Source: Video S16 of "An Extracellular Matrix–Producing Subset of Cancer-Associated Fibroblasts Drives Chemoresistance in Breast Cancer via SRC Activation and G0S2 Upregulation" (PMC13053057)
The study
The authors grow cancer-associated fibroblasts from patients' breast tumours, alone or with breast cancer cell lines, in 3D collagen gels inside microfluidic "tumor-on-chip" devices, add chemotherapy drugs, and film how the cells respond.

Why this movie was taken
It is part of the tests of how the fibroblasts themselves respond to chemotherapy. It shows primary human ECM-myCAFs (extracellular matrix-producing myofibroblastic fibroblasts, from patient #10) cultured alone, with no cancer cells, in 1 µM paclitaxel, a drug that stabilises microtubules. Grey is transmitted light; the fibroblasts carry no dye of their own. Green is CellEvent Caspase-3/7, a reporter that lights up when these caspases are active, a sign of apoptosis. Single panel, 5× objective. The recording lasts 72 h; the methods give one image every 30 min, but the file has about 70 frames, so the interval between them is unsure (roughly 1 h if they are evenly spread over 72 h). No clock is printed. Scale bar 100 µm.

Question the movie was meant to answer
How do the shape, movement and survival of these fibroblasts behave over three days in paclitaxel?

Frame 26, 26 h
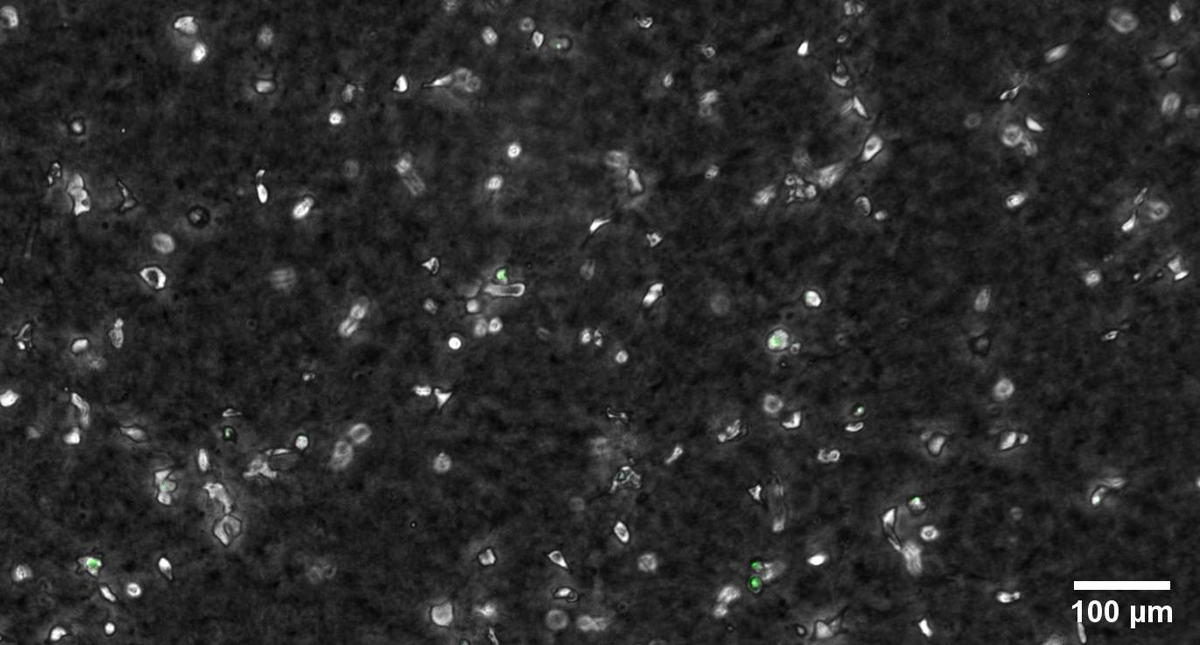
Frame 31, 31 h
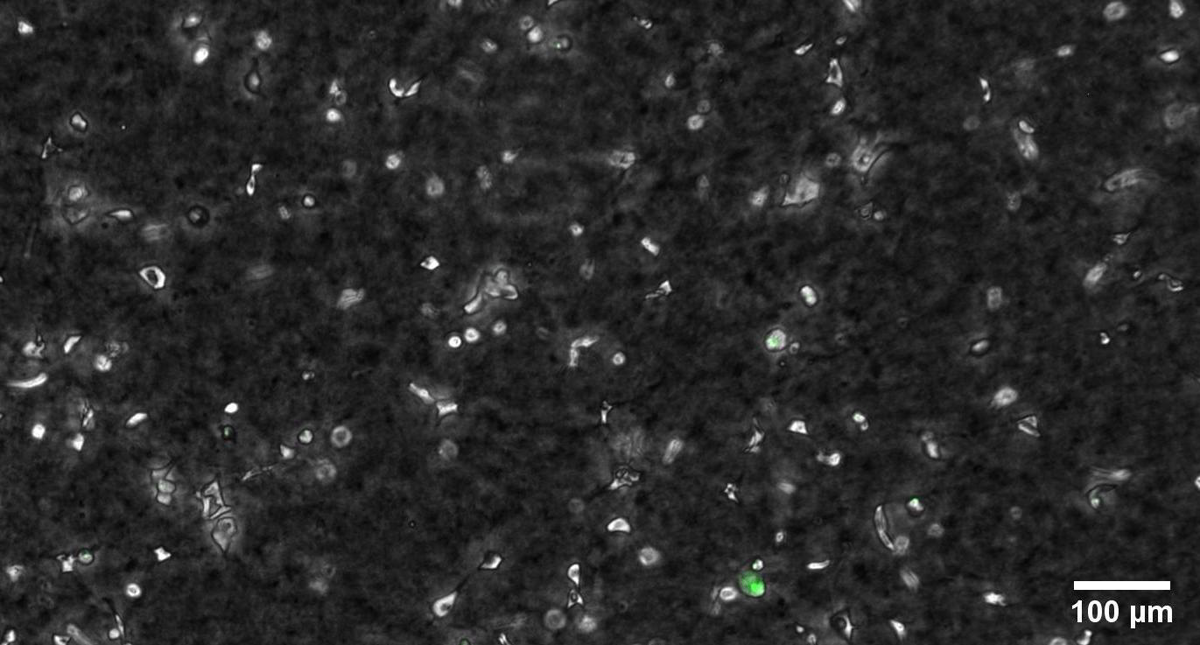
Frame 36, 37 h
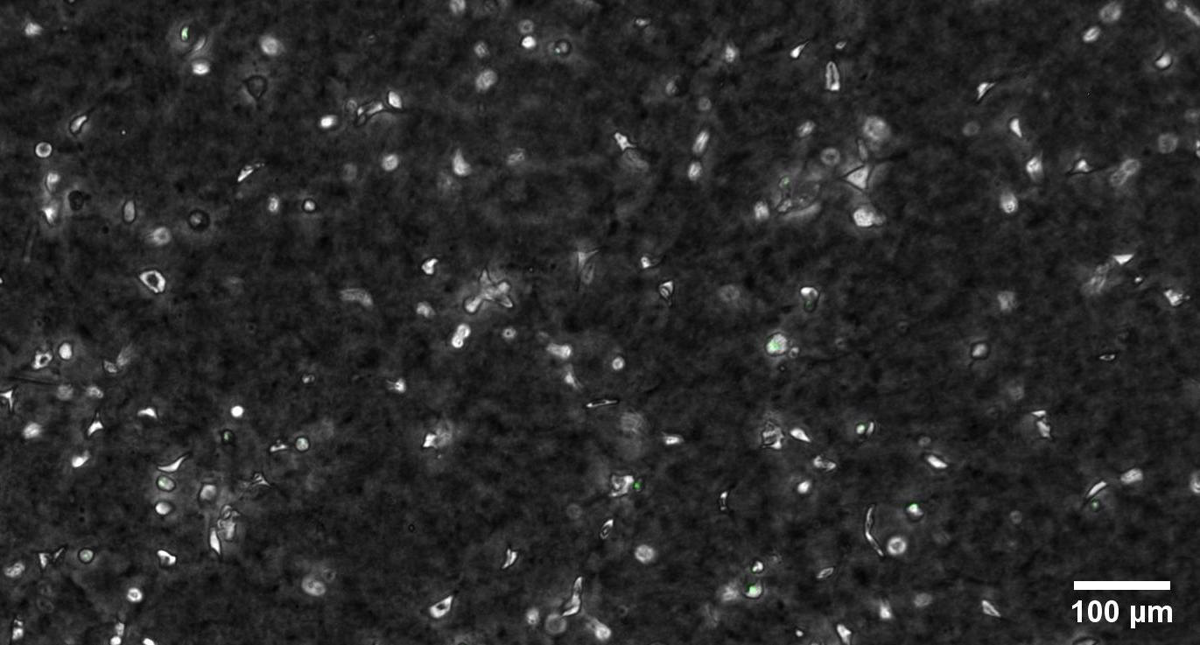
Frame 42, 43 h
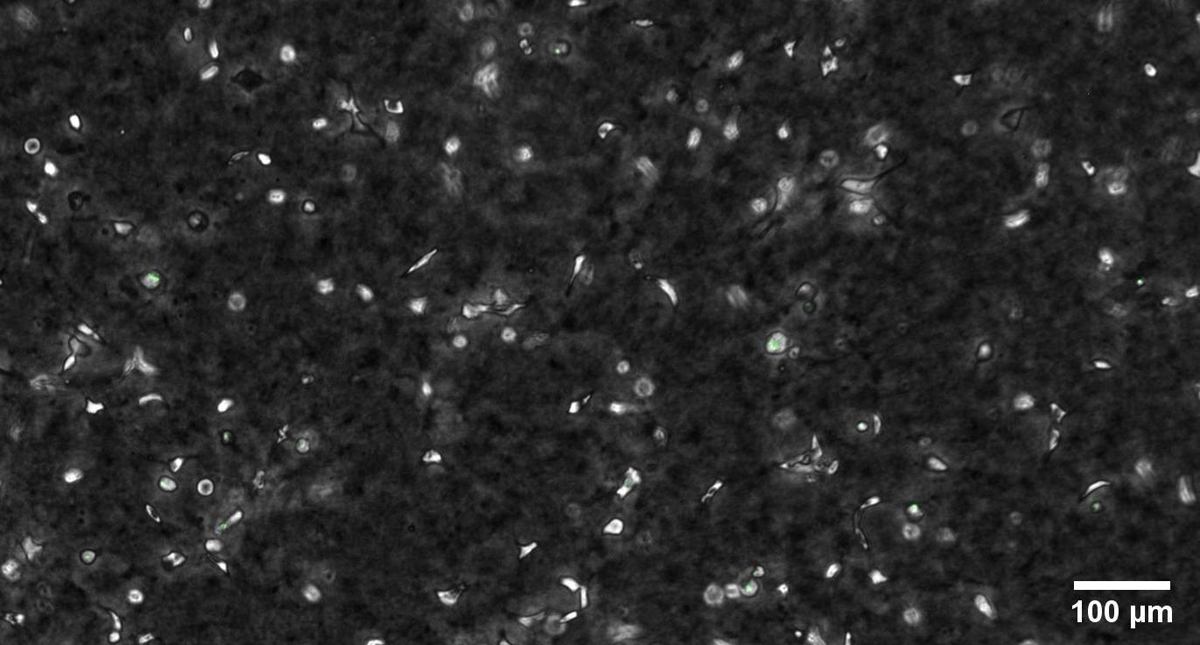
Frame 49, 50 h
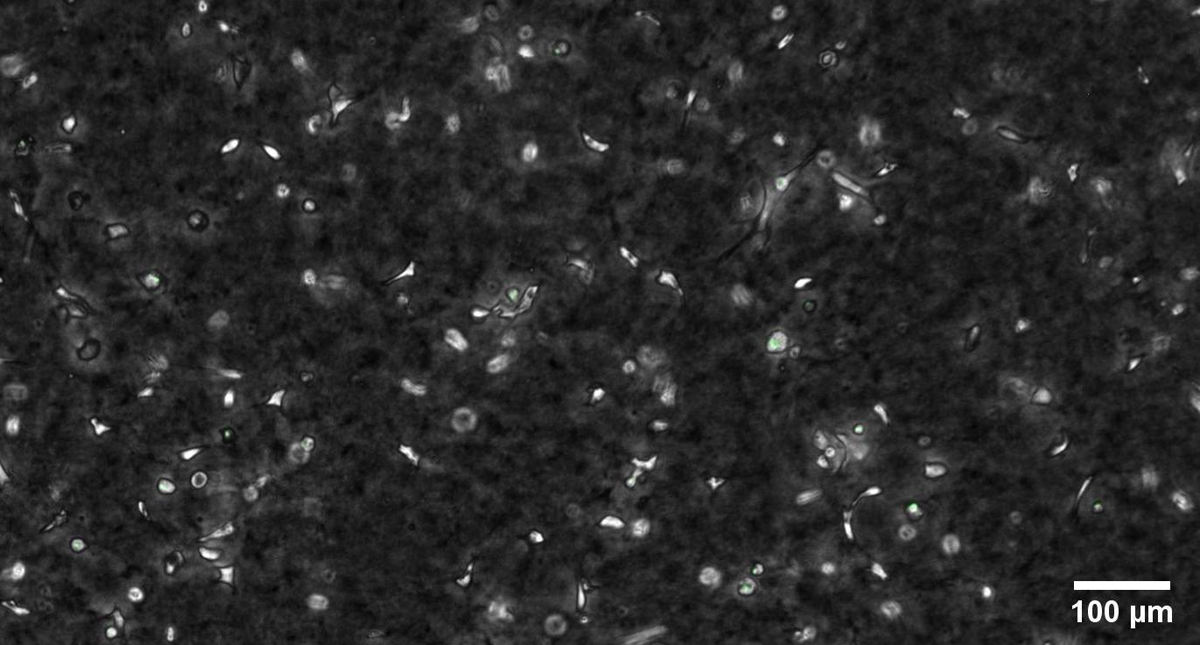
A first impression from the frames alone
One lobed fibroblast appears to resolve into a caspase-positive body and a surviving caspase-negative partner. Seen: this spread cell is caspase-negative and reshaping from 3 to 20 h. A small caspase-3/7 spot appears inside its outline at 22 h and persists to 30 h. By 32-34 h the mass has become two rounded bodies. The upper one keeps a weak, steady signal and hardly moves to 72 h. The lower one stays negative, separates, becomes a slim spindle by 45 h and is still reshaping at 72 h. The notes do not describe this sequence. Inference: the cell may have partitioned off a caspase-active portion and survived. Alternatives are two overlapping cells of which one dies, daughters of an abnormal division with unequal fate, or a neighbour that had engulfed a corpse and released it.

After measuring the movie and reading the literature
Live cells move off an already-green body
What looked like one fibroblast shedding a dying part is better read as a stationary body, already faintly caspase-positive in the first frame, with living fibroblast material pressed against it that later crawls away.

What could not be tested comes first: there is one focal plane and no membrane or nuclear label, so neither cell number nor engulfment can be settled, and this is one event.

The proposal was that a lobed fibroblast switches on caspase in part of itself at 22 h, sheds it and survives. The later half is seen. At frames 32-34 a faint green ovoid parts from grey neighbours; it stays to 72 h while the lower neighbour becomes a spindle and keeps reshaping.

The start is different. The ovoid is already green at frames 1-2 in nearly the same place, outlined apart from a bright crescent and a ringed body. Tracking back from frame 40 stays within a few pixels to frame 1. At frame 21 there are three pieces, and both grey ones leave. It looked negative from 3 to 20 h because green fades across the movie: 15 bodies at frame 1, none at frame 9, 10-12 by frames 15-22. An isolated body shows the same gap. The cause of the gap is unknown. Fresh deaths nearby flash to 167-198; this body never passes about 40.

Several results count against this reading. Of 19 loci green at frame 1, 11 never return in place, so frame-1 green alone is weak evidence. Fixed-template matching failed and forward tracking ended 7 px off. Another locus, (1095,503), becomes weakly green without a flash after frame 20 as a neighbour leaves. At (860,420) a two-lobed object separates and one lobe flashes green while the other stays negative; so a touching pair with unequal fates does occur here, though without evidence that it was one cell.

Elsewhere, 3 of 20 hand-picked loci in 2 of 3 movies show living cells on a green body and then gone. The clearest, in S14, shows the whole course: lone body, arrival at frame 9, wrapping at 10-15, departure by 22. Two are in untreated S13; none of 8 in S15. Paclitaxel is therefore not needed.

I put about 80% on a pre-existing, probably dead body with live fibroblast material on it, 10% on a touching pair in which one died during the movie, 3% on partition. The paper does not appear to describe such contacts; Figure 3G shows green bodies at 0 h. That fibroblasts take up dead cells is known (PMC7461560; PMC5712531). The modest lesson: an apparent caspase onset at 10-22 h in this movie may be an old signal returning.

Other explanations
1. One cell partitions off a caspase-active part and survives: about 3%. For: one apparent outline at frames 13-20. Against: separate outlines and green at frame 1, three pieces at frame 21.
2. Two touching cells, one dying during the movie: about 10%. For: this does happen here, in 1 clear case: at (860,420) a two-lobed object separates by frame 14 and one lobe flashes green at frames 17-18 while the other stays negative; (1095,503) may be a weak version. Against: green at frames 1-2; no flash.
3. Division with unequal fates: about 2%; no rounding or division seen for this mass. The (860,420) pair could be of this kind or two neighbours; untested.
4. Caspase activity that fell and returned in a living body: about 5%. Against: same gap in the isolated body.
Engulfment versus mere overlap cannot be separated within the best explanation. Whether the two grey pieces were one cell or two is open.

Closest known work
PMC7461560 (opened by passages): dermal fibroblasts internalise apoptotic melanocytes. Same: fibroblasts handling dead cells. Differs: internalisation shown, another dying cell type, no release in the passages read. PMC5712531 (opened, abstract passage): states fibroblasts have long been known as non-professional phagocytes. PMC8034728 (opened by passages): same chip and caspase reporter, but on cancer-cell death. PMC6170572 and PMC5655817 (not opened, search abstracts): anastasis, whole cells recovering after caspase activation. Left as new: only that, in 4 hand-picked cases here (this one and 3 in S13/S14), the neighbour leaves and the green body remains.

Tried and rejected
Fixed-template matching from frame 40 failed before frame 32. Segmented area before frame 35 merges halo and neighbours. Stage jump of 4-6 px after frame 33 does not explain separation. Colour noise: two background discs stay at 0 in printed frames. Green at frame 1 as sufficient proof of death: rejected, 11 of 19 loci do not return. Frame-1 green in S15 is hazy over living cells, and S14 has 112 bodies at frame 1 but 12 at frame 2, so their frame-1 values are not used alone. Literature searches on partition and on unequal daughters found no match.

